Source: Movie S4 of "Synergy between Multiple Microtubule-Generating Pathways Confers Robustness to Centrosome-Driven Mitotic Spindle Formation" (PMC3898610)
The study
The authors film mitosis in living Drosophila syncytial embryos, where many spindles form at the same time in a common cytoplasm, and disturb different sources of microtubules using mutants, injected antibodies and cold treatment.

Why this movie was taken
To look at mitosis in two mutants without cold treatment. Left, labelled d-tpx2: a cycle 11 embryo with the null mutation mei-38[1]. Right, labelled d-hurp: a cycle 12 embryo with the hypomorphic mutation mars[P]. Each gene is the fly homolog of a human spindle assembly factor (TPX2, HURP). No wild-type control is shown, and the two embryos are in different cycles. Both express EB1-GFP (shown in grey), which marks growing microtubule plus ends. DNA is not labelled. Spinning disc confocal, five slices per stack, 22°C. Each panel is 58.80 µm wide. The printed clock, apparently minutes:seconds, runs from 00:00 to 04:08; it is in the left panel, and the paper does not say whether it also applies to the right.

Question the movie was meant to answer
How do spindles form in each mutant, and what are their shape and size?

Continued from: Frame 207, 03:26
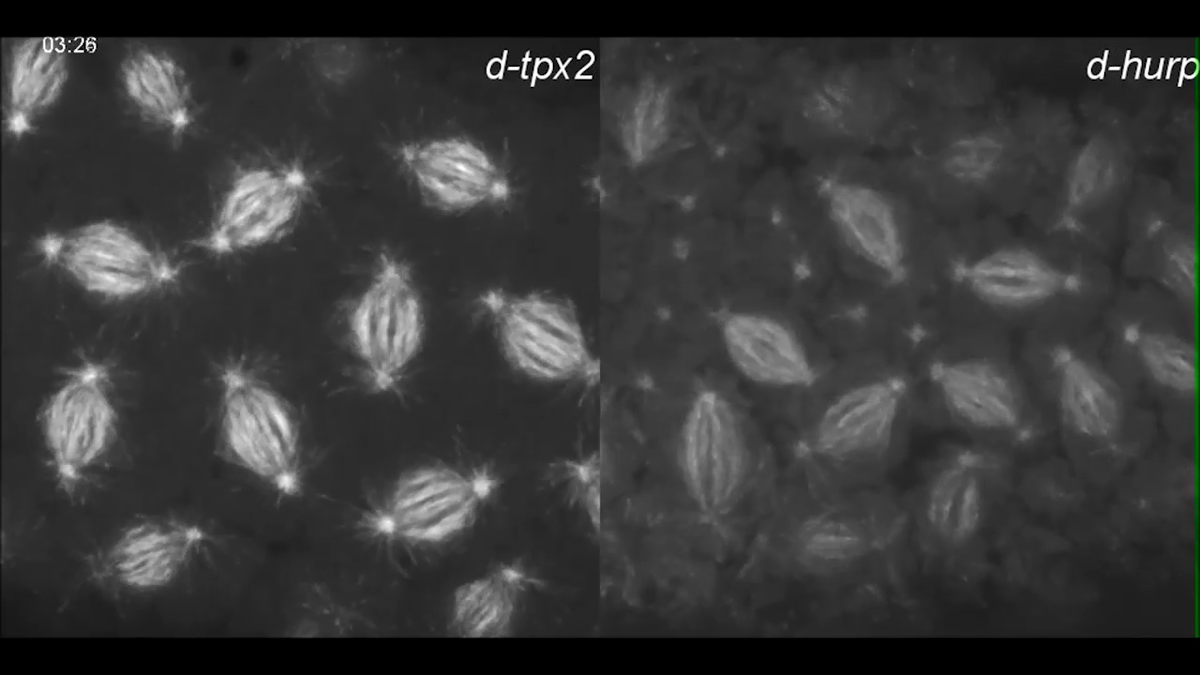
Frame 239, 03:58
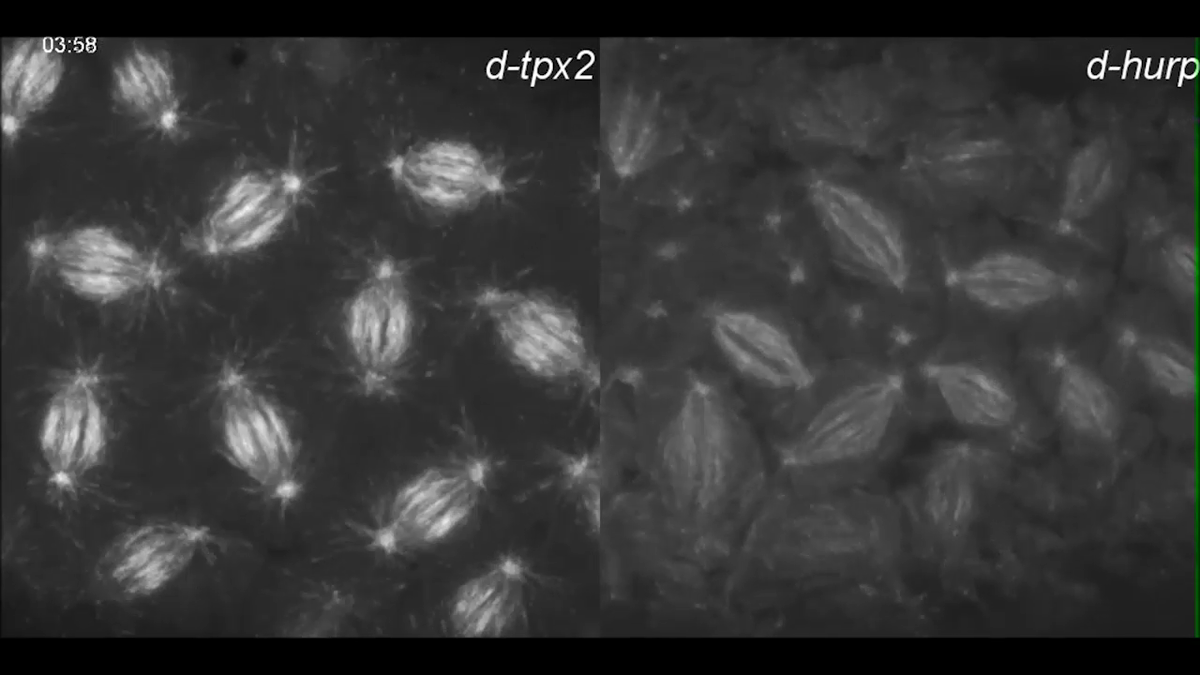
The d-hurp embryo is probably entering anaphase, one spindle at a time, and the d-tpx2 spindles show the first, subtler signs of it. In d-hurp, the spindle that formed first lengthens steadily from about 12 to 16 µm and widens as its EB1-GFP signal thins; its lower pole, now a loose tuft, moves away from the end of the body. Two faint spindles also spread into long, diffuse arrays, and several compact ones lengthen by roughly 5–15%. One centrosome that sat beyond its spindle body rejoins it during this stretch, so coupling there was not lost. Sliding of interpolar microtubules probably drives the poles apart while growth is redistributed along the array. Without labelled DNA or a clear midzone, chromosome separation remains unproven, and focus may exaggerate the broad, faint shapes. The spindle-less centrosomes persist, still without arrays.

In d-tpx2, growth near both ends of the spindle bodies falls by about a fifth while the middle stays as bright, so plus ends are already starting to withdraw from the poles. Pole-to-pole distance rises only slightly, from about 10.1 to 10.6 µm on average, most clearly in two spindles. Astral rays grow longer and growing ends appear farther into the cytoplasm, so astral growth is increasing without d-TPX2.

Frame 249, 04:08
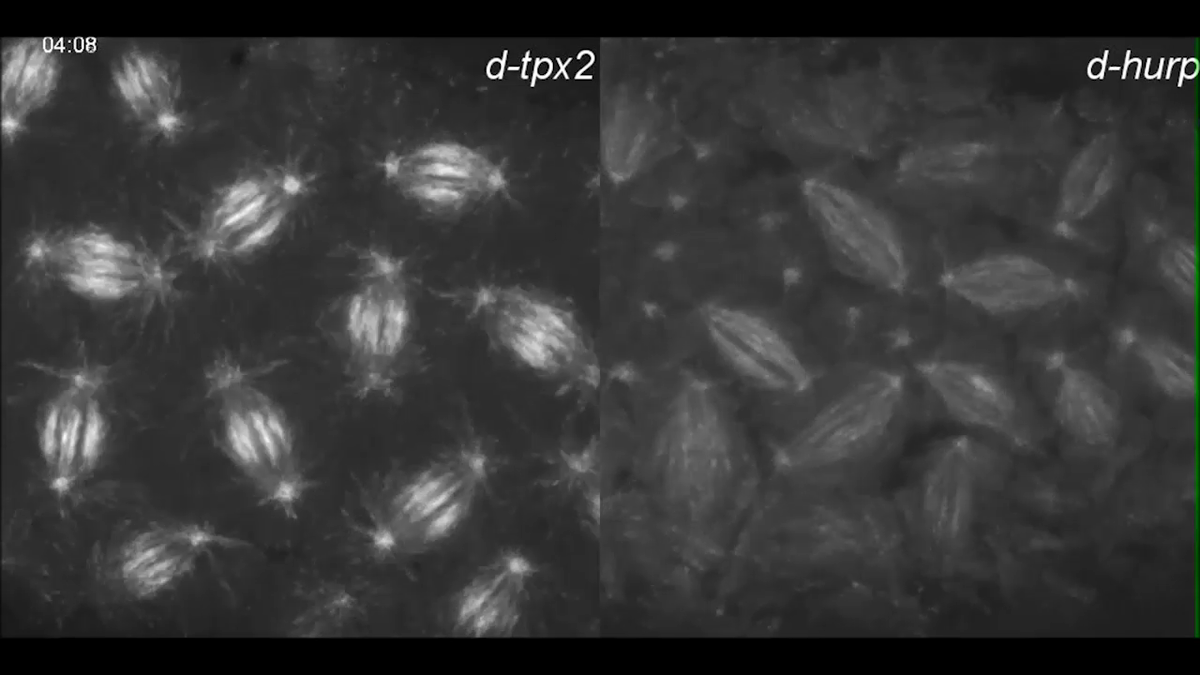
The d-tpx2 spindles now appear to be entering anaphase together, because microtubule growth withdraws sharply from their polar regions and concentrates in the middle. EB1-GFP dims by a further quarter or so between each pole and the spindle body in these last ten seconds, while thick central bundles stay bright and turn more blunt-ended. The poles also begin to move apart: every in-focus spindle measured lengthens, from about 10.6 to 11.1 µm on average, and the longest reaches about 12.5 µm. Astral rays persist, so this is redistribution rather than collapse, and fading alone would not spare the centre. In other fly embryo work, falling cyclin B lets plus ends invade the equatorial overlap zone, where sliding pushes the poles apart (PMC3080273). Chromosomes moving poleward could also displace signal, but they are unlabelled. The null therefore probably permits this switch.

In d-hurp, a few compact spindles lengthen by roughly another 3–6%, supporting early anaphase, but growth in those spindles stays spread along their length without a distinct midzone. The spindle-less centrosomes persist. The movie ends before either embryo shows completed segregation.

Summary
In these embryos, many nuclei share one cytoplasm, and each builds a spindle between two centrosomes, which supply the first abundant microtubules. At 00:00 centrosomes flanked mostly clear, round nuclei. Growing plus ends, reported by EB1-GFP, entered from the poles, probably where the envelope opened: already at 00:00 in the leading d-hurp nucleus and from about 00:28 in d-tpx2. By 00:58 nearly all in-focus d-tpx2 nuclei held bipolar arrays, while d-hurp nuclei converted unevenly until about 01:20. From 01:50 to 02:54 spindles kept a fairly steady length while bundles sorted into parallel fibres with dark gaps, probably around chromosomes. In d-tpx2, polar foci loosened and astral growth increased from about 02:54. After 03:26 growth withdrew from the poles, sharply after 03:58, while spindles lengthened about 10%, suggesting anaphase onset. In d-hurp, the first-formed spindle lengthened from about 03:00 and others by 03:58, but growth stayed diffuse. Small d-hurp centrosome pairs never built lasting spindles. Completed segregation was not seen.

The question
The movie answers partly. In both mutants, spindles form from centrosomes inward and become bipolar, fusiform and filament-rich (00:24 to 01:20), so active centrosomes can support assembly without d-TPX2 or with reduced d-HURP. In-focus d-tpx2 spindles are about 10–12 µm long with focused poles and attached centrosomes (01:50, 03:26). Most d-hurp spindles are about 10–11 µm at 01:50, with more variable pole shape and timing. The movie itself has no wild type. In the EB1-GFP control movie of the same study, spindles look more slender: roughly 2.4–2.7 times as long as wide, against about 2 in both mutants. Control poles also move about 50% farther apart between the round-nucleus stage and metaphase, against about 15% in d-tpx2 and 25–30% in d-hurp. Both mutants may therefore make shorter, stubbier spindles, but this rests on one embryo each, cycles are not matched, mars[P] is hypomorphic, and tilt affects length. EB1-GFP cannot reveal a lost chromatin-derived population hidden by centrosomal microtubules.

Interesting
1. Several d-hurp centrosomes, some in pairs about 5–7 µm apart, are present without a clear nucleus at 00:00 and persist to 04:08 without spindles. They may have been left behind by nuclei that sank after an earlier failed division, or have dissociated from their nuclei, as reported in mars null embryos (PMC3617137). Their persistence is clear; the cause is open. Imaging histone and centrosomes in depth from the previous cycle, with wild-type and rescue controls, would test it.

2. d-tpx2 spindles concentrate growth centrally as they start to lengthen (03:58 to 04:08), much as control spindles do, whereas two d-hurp spindles with both poles in view lengthen by about 15–20% after 03:26 without that concentration. Reduced d-HURP might uncouple these anaphase steps, but control spindles also lengthen somewhat before the shift, and focus, bleaching or cycle could contribute; confidence is low. Cycle-matched movies with labelled chromosomes and cyclin B, including wild type, would tell.

3. Before that switch, d-tpx2 polar foci loosen while astral rays lengthen (02:54 to 03:58). Falling mitotic kinase activity may release pericentriolar material and favour longer astral growth. The change is fairly certain, the mechanism a guess. Co-imaging centrosomin or γ-tubulin, tracking EB1 comets and blocking cyclin B destruction would test it.

